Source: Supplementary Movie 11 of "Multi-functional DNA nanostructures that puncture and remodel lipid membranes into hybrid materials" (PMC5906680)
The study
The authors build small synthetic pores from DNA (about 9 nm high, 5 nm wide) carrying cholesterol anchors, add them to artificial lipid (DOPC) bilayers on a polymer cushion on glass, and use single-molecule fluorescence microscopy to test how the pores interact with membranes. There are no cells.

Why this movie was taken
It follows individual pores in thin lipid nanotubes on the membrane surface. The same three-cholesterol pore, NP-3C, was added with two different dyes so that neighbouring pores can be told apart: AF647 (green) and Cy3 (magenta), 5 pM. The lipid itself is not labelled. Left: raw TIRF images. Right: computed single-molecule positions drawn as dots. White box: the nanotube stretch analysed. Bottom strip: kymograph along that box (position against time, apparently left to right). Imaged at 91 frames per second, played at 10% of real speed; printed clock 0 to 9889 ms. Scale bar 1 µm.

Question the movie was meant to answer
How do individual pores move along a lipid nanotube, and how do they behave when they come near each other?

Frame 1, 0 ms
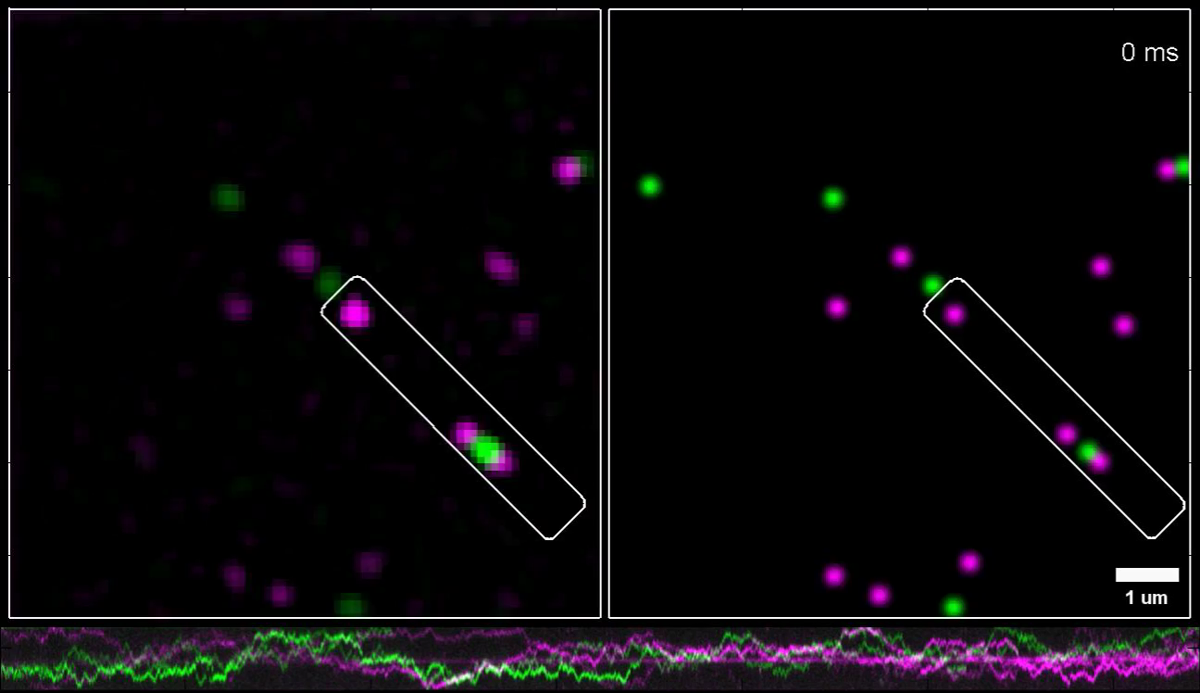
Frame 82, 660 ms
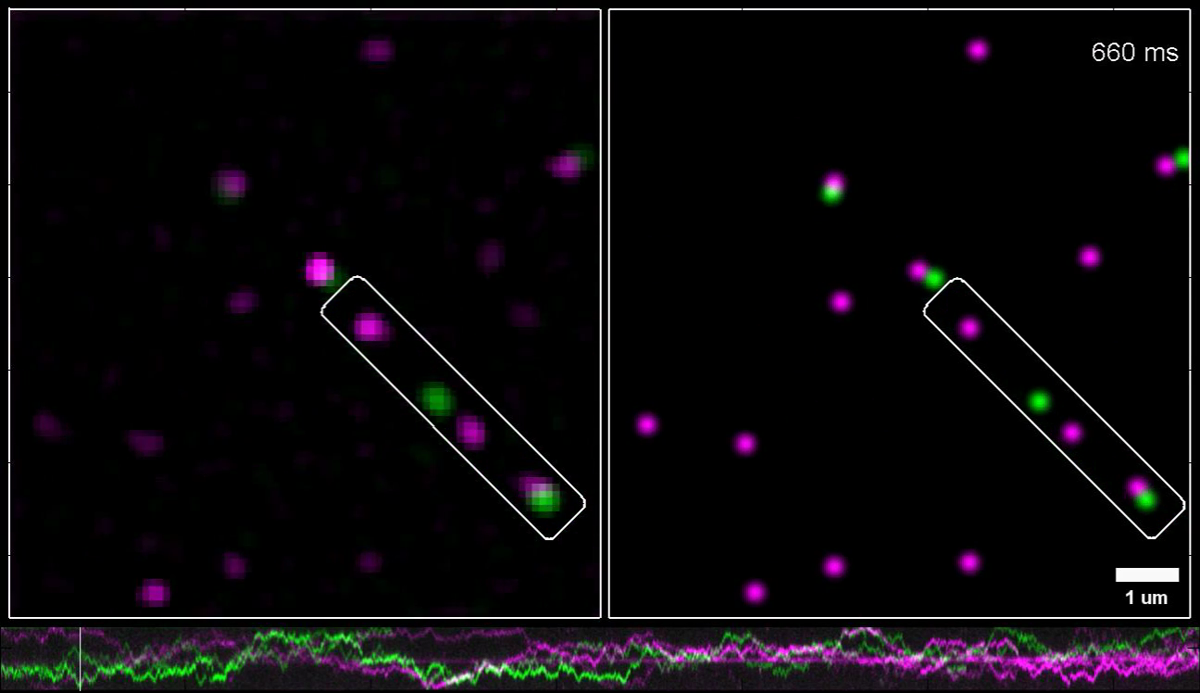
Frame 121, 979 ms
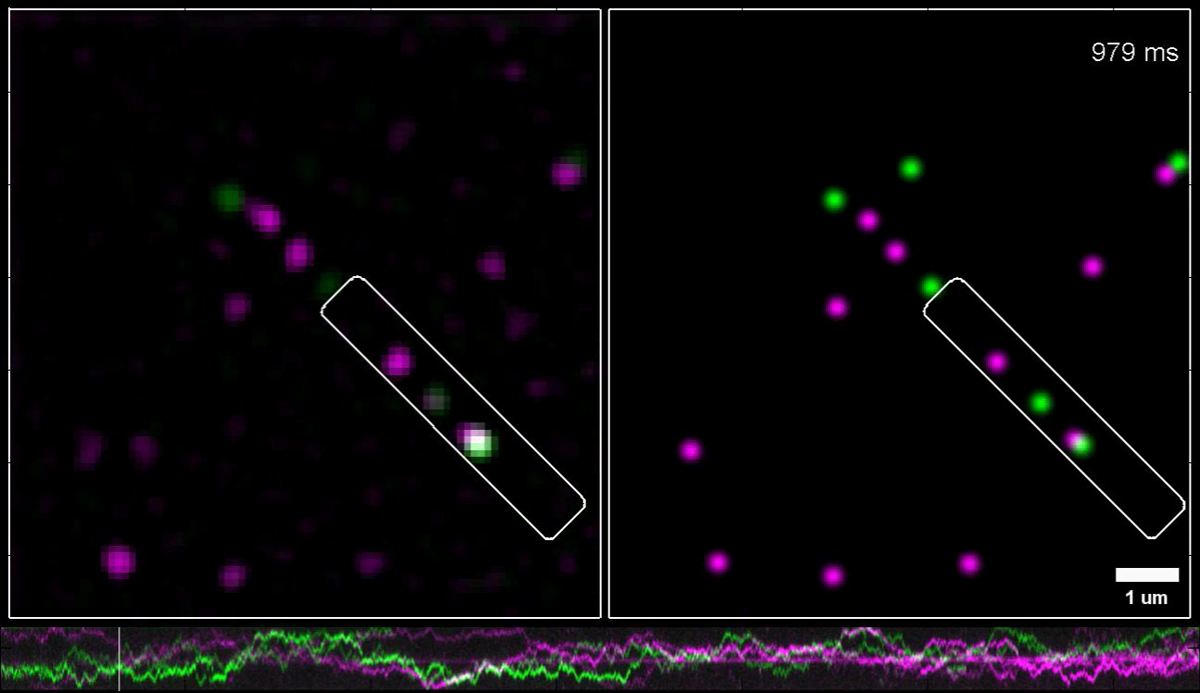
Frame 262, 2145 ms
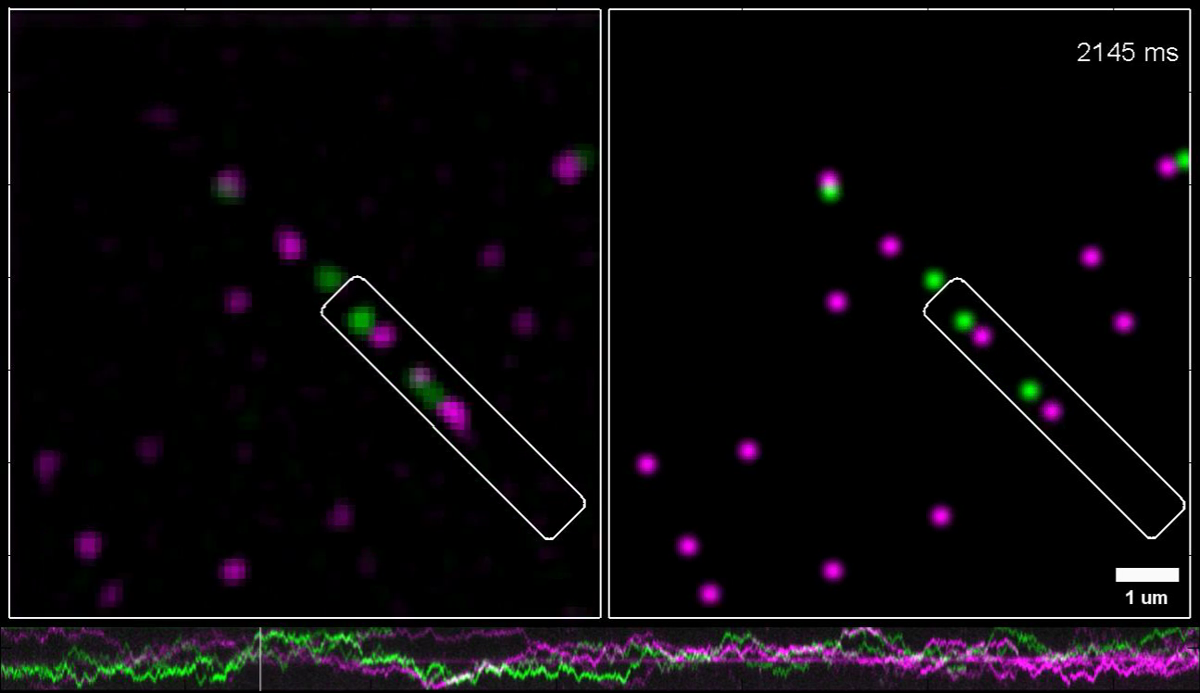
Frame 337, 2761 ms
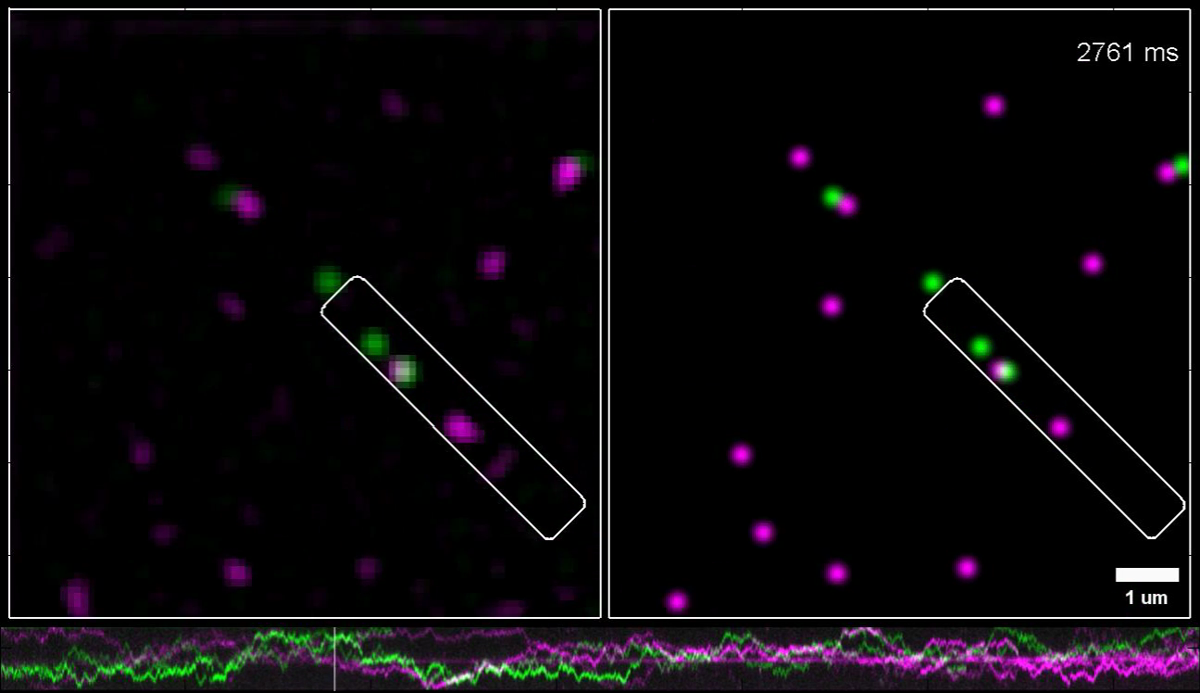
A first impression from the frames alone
Pores look strongly enriched on the nanotube relative to the flat bilayer. Seen: the boxed line, about 5 µm long, usually carries about 4 to 6 resolved pores. The rest of the roughly 9.5 by 9.5 µm field shows about 10 to 15 spots, several of them fixed. Estimate: a tube that looks like one line cannot be much wider than the optical resolution. Even a 0.3 µm diameter gives only about 5 µm² of boxed membrane, so the density there is around 1 per µm², against roughly 0.15 per µm² outside. A thinner tube makes the contrast larger. Inference: the pores may partition into curved membrane, insert more readily on an exposed tube away from the cushion, or be retained there once they arrive. The notes treat the tube only as a one-dimensional track, not as a place where pores collect.

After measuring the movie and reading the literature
DNA pores crowd onto lipid nanotubes
In all four tube movies measured, synthetic DNA pores are denser per area of membrane on thin lipid tubes than on the flat membrane around them, but how much denser and why cannot be settled here, and the authors already state this enrichment.

What this movie cannot test comes first. The lipid is unlabelled, so tube membrane area is assumed, and there is no one-cholesterol control on tubes. The cause of any enrichment is therefore open.

What is seen is an excess of pores along the tube. The boxed 5.5 µm carries about four detected pores at a time, 0.72 per µm, against about 0.13 spots per µm² of flat bilayer, most of them stuck. Parallel strips elsewhere hold about 25 times fewer mobile magenta pores and almost no mobile green ones. The excess recurs in 3 of 3 other nanotube movies, at 23 to 30 times the matched mobile density, so in 4 of 4 tubes.

Two checks limit its size. First, membrane area: equal density in the box would need 5.5 µm of membrane around a line no wider than a single spot. Second, missed pores: simulated motion blur costs fast flat pores little unless spots are near the detection limit, where the loss reaches 2.7-fold. I therefore also compared raw brightness, charging all display floor to the flat membrane and allowing a 0.3 µm tube. The box keeps 5-fold (magenta) and 12.6-fold (green). The upper stretch keeps 2-fold in magenta but falls to 0.3 in green, where almost no mobile green pores were present. Movies 7, 9 and 10 keep only 1.4, 2.1 and 3.2. So enrichment stands in every tube, but a large factor depends on the paper's diameter of 20 nm or less, which was not measured on this tube. It is also inflated because a pore-free tube would be invisible. In Movie 10 a soluble dye marks the tube independently, which answers this for one tube of four.

The authors favour pores inside the lumen, and allow a thermodynamic or kinetic origin. A steady box count over 10 s fits slow exit without proving it; pores in protrusions exchange over a minute or two (Supp. Fig. 6). Trapping during tube formation remains open. Easier insertion away from the cushion is untested.

The finding is in the source paper. It has a section on preference for curved membrane, plots a twofold excess over lipid in protrusions (Fig. 5c), and writes 'substantial enrichment in lipid nanotubes'. I viewed Figs 5 and 6 and Supplementary Figs 6 to 12 and found no per-area value for nanotubes. What is left is a rough bound, possibly nearer the 63 ± 35 fold of an autophagy complex on pulled tubes (PMC9750143) than to twofold, but not shown to be. The reader's remark that tubes were treated only as tracks is true of the notes, not of the paper.

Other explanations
1. DETECTION BIAS. For: part of the flat population moves at 2.5 µm²/s against 1 on tubes. My blur simulation shows flat fast pores detected at 0.80 against 0.97 on a tube for mid-brightness spots, equal for bright ones, and 0.0075 against 0.02 near the detection limit, a 2.7-fold loss. The drop from 23-30x by counting to 1.4-3.2x at 0.3 µm by brightness partly reflects different denominators (mobile-only strip against all light and floor) and partly possible missed pores. Against: brightness still exceeds flat; magenta flat dots link between frames above chance, 43% against 6%. Main cause 0.08.

2. SELECTION. Lipid is unlabelled, so pore-free tubes are invisible and this field was picked for collisions. Against: sulforhodamine B marks the Movie 10 tube independently, and it shows the excess, but that is 1 tube of 4. Probability that it supplies over half of the apparent factor 0.3.

3. MORE MEMBRANE THAN ASSUMED (bundle or multilamellar). For: lipid-labelled tubes in Supp. Fig. 7 vary visibly in brightness, so some may be bundles; in Movie 7 a perimeter of only 1.3-2.1 µm would cancel the threshold-free excess. Against: spot-limited width, TEM 15-20 nm. Probability 0.07.

4. TRAPPING WHEN THE TUBE FORMS. Not excluded; the authors write 'thermodynamically or kinetically favored'. Probability as main cause 0.35.

5. EASIER INSERTION AWAY FROM THE CUSHION (reader's idea). Not tested by any movie.

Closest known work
PMC5906680 (source, opened) is nearest: same pores, same tubes, same claim. Left as new: only a rough per-area bound for nanotubes, which the parts I read do not give.

PMC9750143 (opened, passages only): ATG12-ATG5-ATG16L1 sorts 63 ± 35 fold onto 20-40 nm radius tubes at low density, less at high density. Same kind of tube/flat ratio; differs in being a protein with an amphipathic helix on pulled tubes of measured radius.

Not opened, search abstracts only: PMC4634128 (IRSp53 senses negative curvature inside tubes), PMC5824810 (curved DNA origami shapes membranes), PMC12511405 (cholesterol DNA shells drive budding).

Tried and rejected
- First detection pass counted frame lines and box outline (215 dots/frame); redone in a check. A scale-bar corner still added 2 dots/frame to flat, subtracted by hand; a check's ratios against all flat spots are therefore about a fifth low.
- Earlier statement that enrichment is 'at least 5-fold and probably tens-fold' dropped: it held only for the box of the main movie; the other movies' brightness bounds are 1.4-3.2x at 0.3 µm.
- Box against upper stretch (0.72 against 0.30 per µm): not used as evidence of compartments. Only about two mobile green pores are involved (Fig. 6j), and both falling in one given half has a 1 in 4 chance.
- Movie 6 two-colour ratio: display saturated. Movie 8 could not be opened (five-movie limit).
- Movies 7, 9 and 10: tube lines hand-drawn; Movie 9 field small and chosen; overlay pixels in 7 and 9 inpainted, which can distort on-tube brightness.
- Net bleaching or loss in the box: none seen over four quarters.

